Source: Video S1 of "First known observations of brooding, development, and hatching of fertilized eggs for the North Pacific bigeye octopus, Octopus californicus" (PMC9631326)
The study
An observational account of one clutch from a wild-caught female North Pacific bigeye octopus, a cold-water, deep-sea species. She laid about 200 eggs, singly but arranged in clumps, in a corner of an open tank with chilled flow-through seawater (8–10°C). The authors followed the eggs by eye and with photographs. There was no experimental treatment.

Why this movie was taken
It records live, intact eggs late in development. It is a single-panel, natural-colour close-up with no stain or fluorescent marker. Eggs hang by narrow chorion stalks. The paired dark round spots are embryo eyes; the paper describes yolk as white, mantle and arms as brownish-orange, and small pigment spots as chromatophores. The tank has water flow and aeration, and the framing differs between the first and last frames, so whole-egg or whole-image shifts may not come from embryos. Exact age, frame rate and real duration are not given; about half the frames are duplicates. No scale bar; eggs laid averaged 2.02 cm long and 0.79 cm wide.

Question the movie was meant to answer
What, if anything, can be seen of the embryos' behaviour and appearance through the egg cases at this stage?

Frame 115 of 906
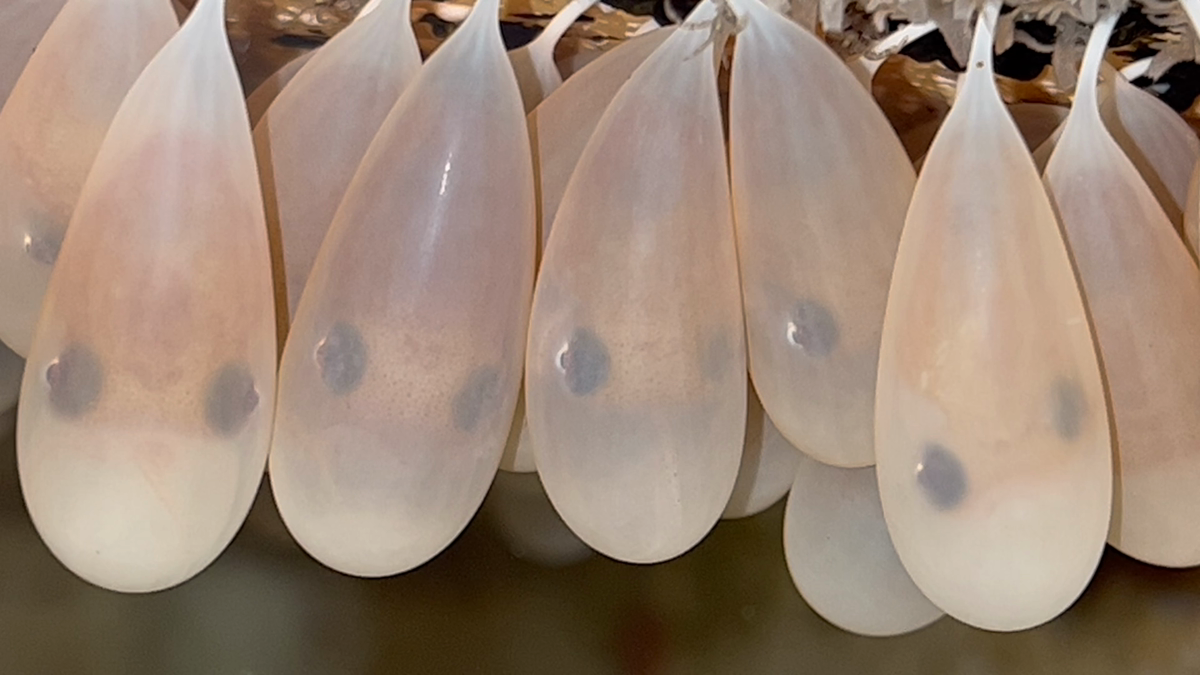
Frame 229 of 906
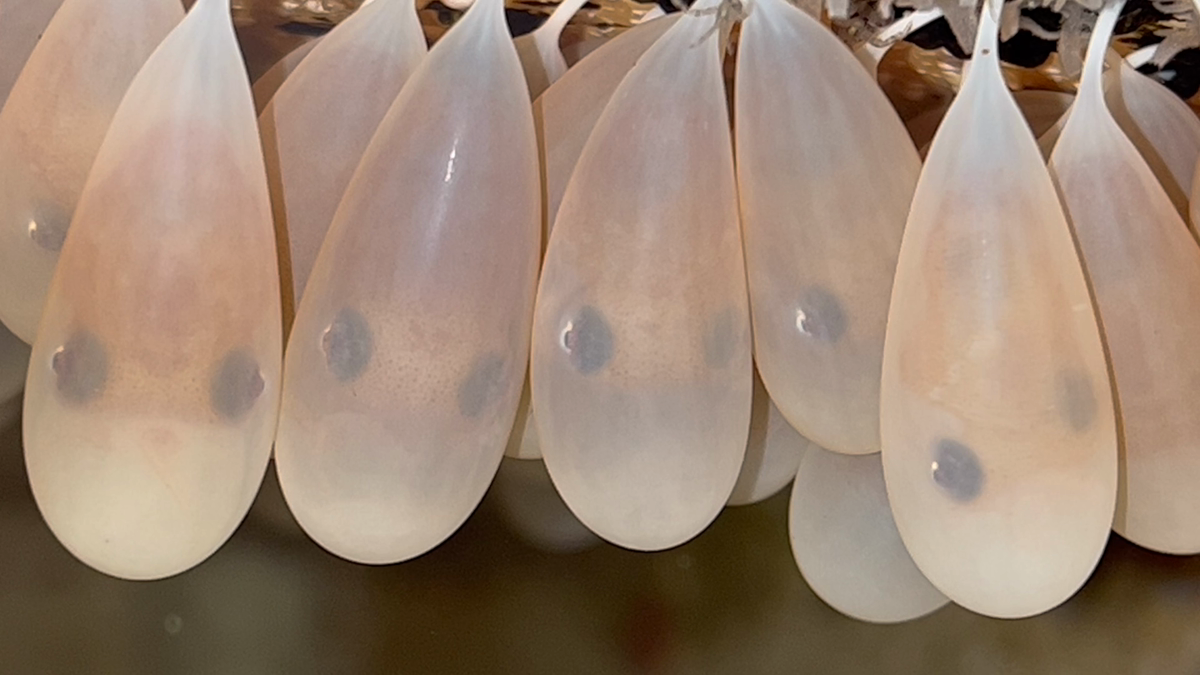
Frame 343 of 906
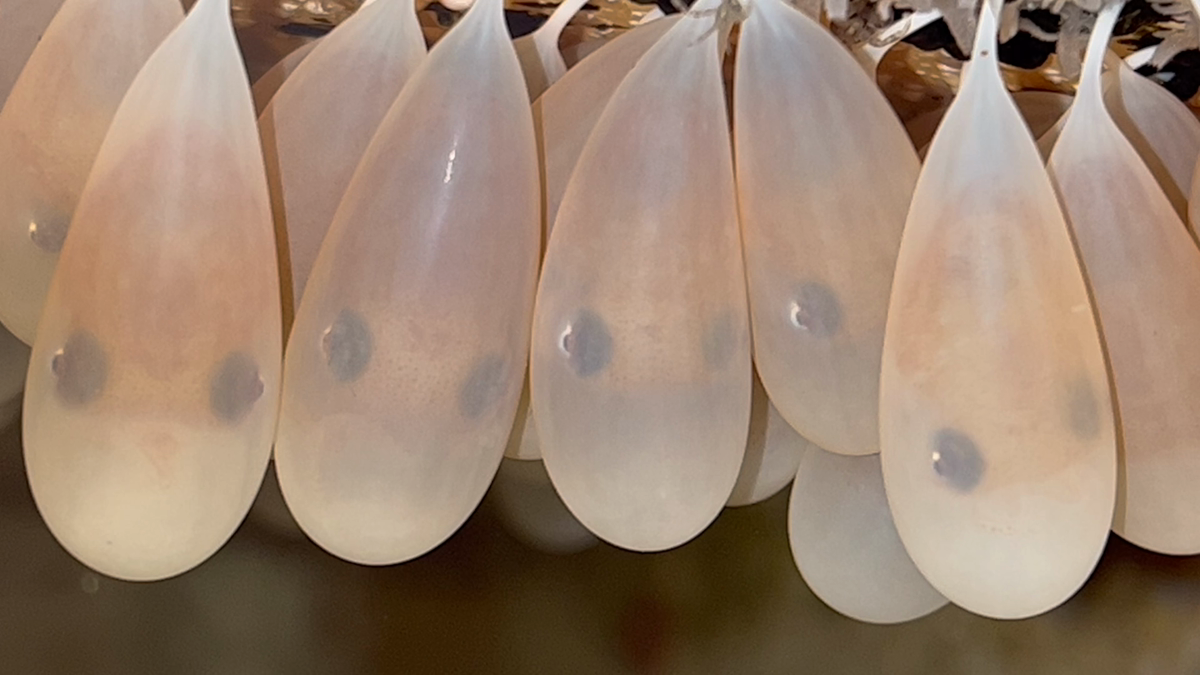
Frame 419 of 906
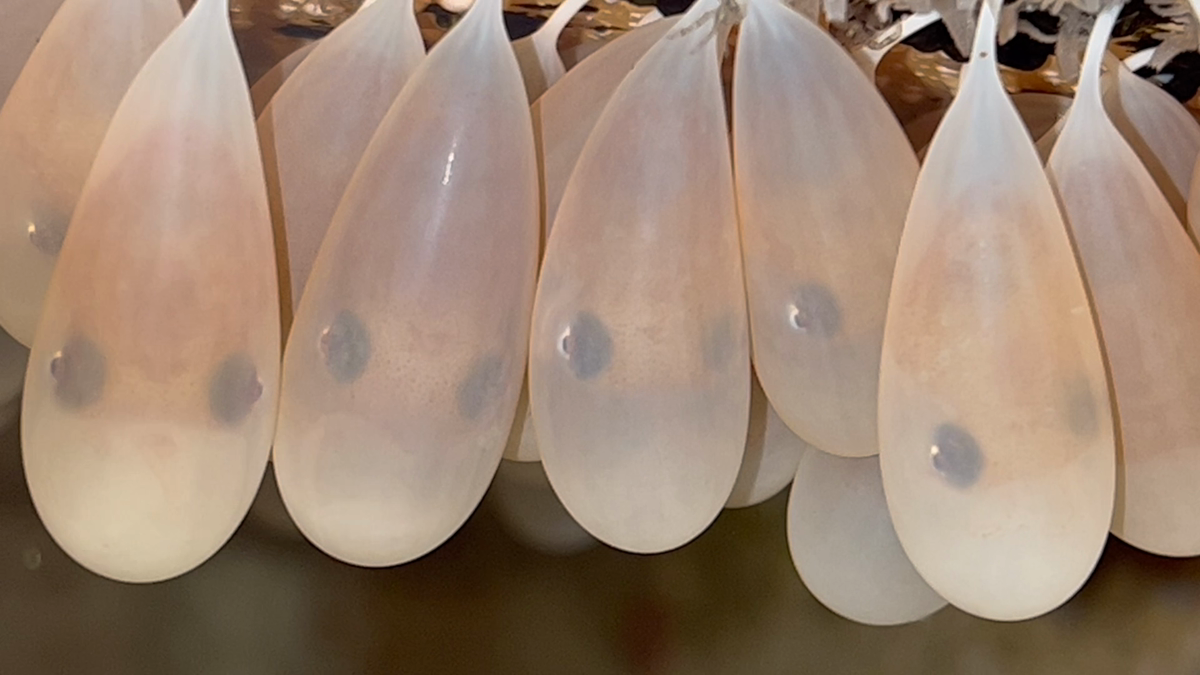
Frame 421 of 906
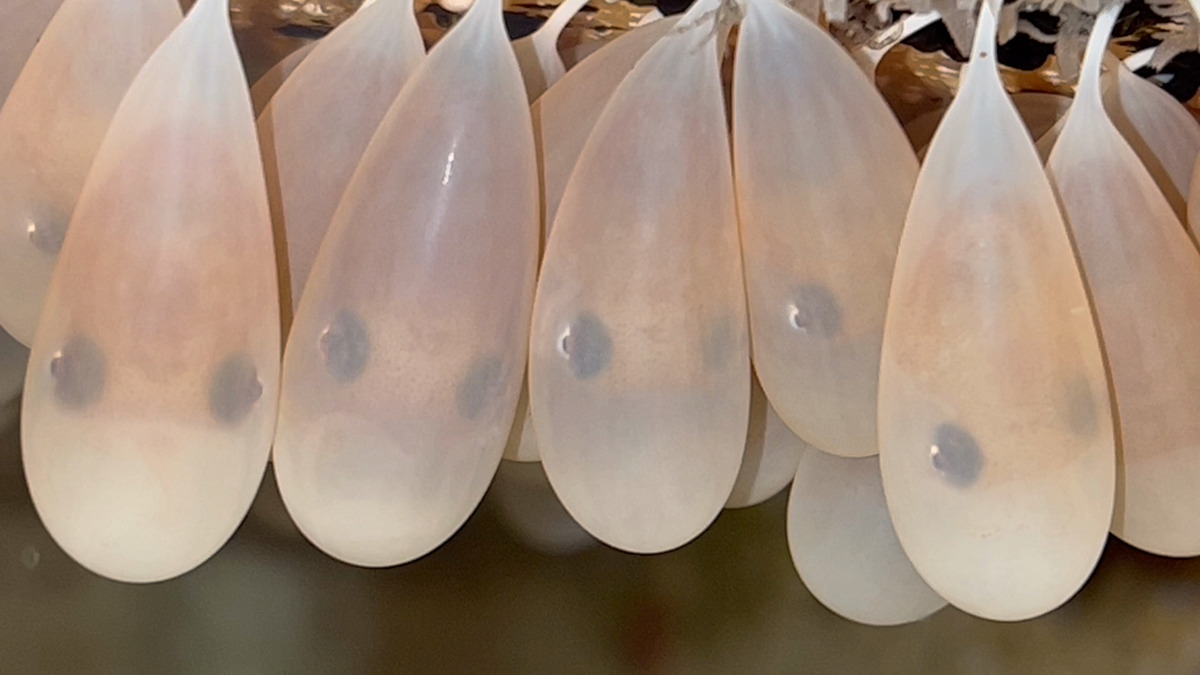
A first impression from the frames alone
Head advances alternate sides and include a reversible roll: possible rehearsal of the final turn. Frames: the nearer eye leads the first push (80-165). The farther eye leads the levelling turn (565-609) and the roll near 697, when the nearer eye's lens turns away and the farther eye darkens. The lens is back by 801-905, and the nearer eye leads again. Prior knowledge: octopus embryos make a final reversal before hatching, and the hatching movie from the same study reportedly shows the mantle at the free end. Inference: alternating-side pushes plus an incomplete roll could be repeated partial reorientation attempts. They could equally be undirected squirming, since the animal ends with its mantle still toward the stalk.

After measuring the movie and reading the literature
Octopus embryo squirms and tilts inside its egg
In this film, one late octopus embryo of the four tracked tilts its head first toward one side and then the other, shortens its body and comes back to nearly where it began; the movement is real, but whether it has anything to do with the turn octopus embryos make before hatching could not be tested.

The test that would decide this, following single eggs on a clock until they turn, cannot be run with these films. Rehearsal is therefore untested, and nothing here supports it.

What is seen is movement of one embryo, of four tracked. With both eyes tracked relative to its own egg, the line between them starts tilted about 10° with the near eye closer to the free end. It steepens to 37-40° as the near eye is pushed about 80 px, some 15% of egg length, toward the yolk, then settles near 21°. From frame 561 the far eye moves 39 px and the line levels. It reverses to -16 to -18° (697-745) and ends at +11°. Levelling began before the camera was reframed, and neighbours showed no comparable tilt, so this is not egg swing or parallax. The neighbours were not perfectly still: features shifted up to 13 px, and egg 2 probably tilted about 8° at roughly 751-791. That coincides with the target's return, leaving a shared disturbance possible.

The first description needs changes. A partial roll fits the later frames, when the near lens turns away and the far eye darkens, but it is clearest at 745-775, not 697. An earlier glint loss at 585-597 looks like a pale flap over an eye that stays dark. The last phase is a retreat: the head withdraws about 50 px toward the stalk, and the orange mantle edge drops briefly just before, so the body seems to shorten. The roll angle is uncalibrated.

The turn itself is credible. In the hatching film, visible unhatched neighbours have mantle-like tissue at the free end, opposite to this embryo and the 7-month photograph, and octopus staging places a second reversal just before hatching. Yet this embryo finishes near its starting attitude, and a long-axis roll is not an end-over-end turn. Ordinary squirming, perhaps provoked, needs fewest assumptions. Cause and function are inference.

The source paper mentions only slight movements in the eggs, and all its figures and both movies were examined. The nearest paper opened records that late embryos of another octopus can move before the second inversion. What remains new is a measured tilt trace for one animal. The search covered open papers only; older work on embryo position changes was not readable. Interest is low.

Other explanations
1. Partial attempts at, or rehearsal of, the final reversal: about 0.06. For: Fig 1g has body toward the stalk, Video S2 neighbours have mantle-like tissue at the free end, so a turn presumably occurs between. Against: returns near its start; extremes +40 and -18°, far from 180°; a long-axis roll is not an end-over-end turn; 1 embryo, 1 cycle. The deciding test cannot be run here.
2. Response to camera, light, flow or handling, as trigger: about 0.25, compatible with squirming. For: a close-up being reframed; egg 2 appears to move slightly at about 751-791, as the target returns. Against: the first bout (about 80) and levelling (about 561) start before the pan, with no comparable tilt in the other three. One coincidence cannot show a shared cue.
3. Respiratory or other mantle contraction as part of the late shortening: about 0.3. Against: one slow event; rhythm not measured.
4. Camera parallax or egg swing: below 0.03 for the tilt reversal (registration, neighbours, onset before pan). It does affect glint at 620-660.
5. Pale structure covering the lens: about 0.8 for the 585-597 glint loss only; arm, funnel or lid fold cannot be told apart.

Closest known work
Nearest, PMC12649247 (opened), Amphioctopus kagoshimensis: Stage XVIII embryos can move within the egg; some make a second inversion at Stage XIX. Same: late embryo movement before the turn. Differs: no tilt or roll scoring, small eggs, 22-24.5°C.
PMC7164171 (opened), Octopus vulgaris atlas: second reversion at Stage XIX positions the embryo for hatching; earlier embryos rotate slowly about the long axis. Differs: that rotation is in much younger embryos; no rehearsal in the passages read.
PMC6899024 (opened), Octopus insularis: eye movements, whole-body contraction, second inversion done by Stage XX. Differs: no reorientation bouts in the passages read.
PMC5469150 (opened), cuttlefish: rhythmic mantle contractions seen through the capsule. Differs: no posture or turning.
PMC12425330 (opened): no match for the terms. PMC4116195: search result only, brooding length.
Left as new: a measured tilt trace of one embryo of this species; no new principle.

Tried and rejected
First far-eye track jumped to the egg's right edge over 565-685; redone with the edge excluded and checked on overlays. In that redone track the far-eye x is capped near the mask edge, so lateral position and spacing there are less reliable than tilt. Glint alone as a roll measure: rejected (cover by a flap, pan blur). Calibrated roll angle: rejected (depends on flexion). Egg 2's late tilt change: kept as a small likely movement that weakens the stillness control, not as a finding. Video S2 as a repeat: rejected because a hatchling disturbs the egg. Frame duplication: none among decoded frames (every second kept); no splice seen.

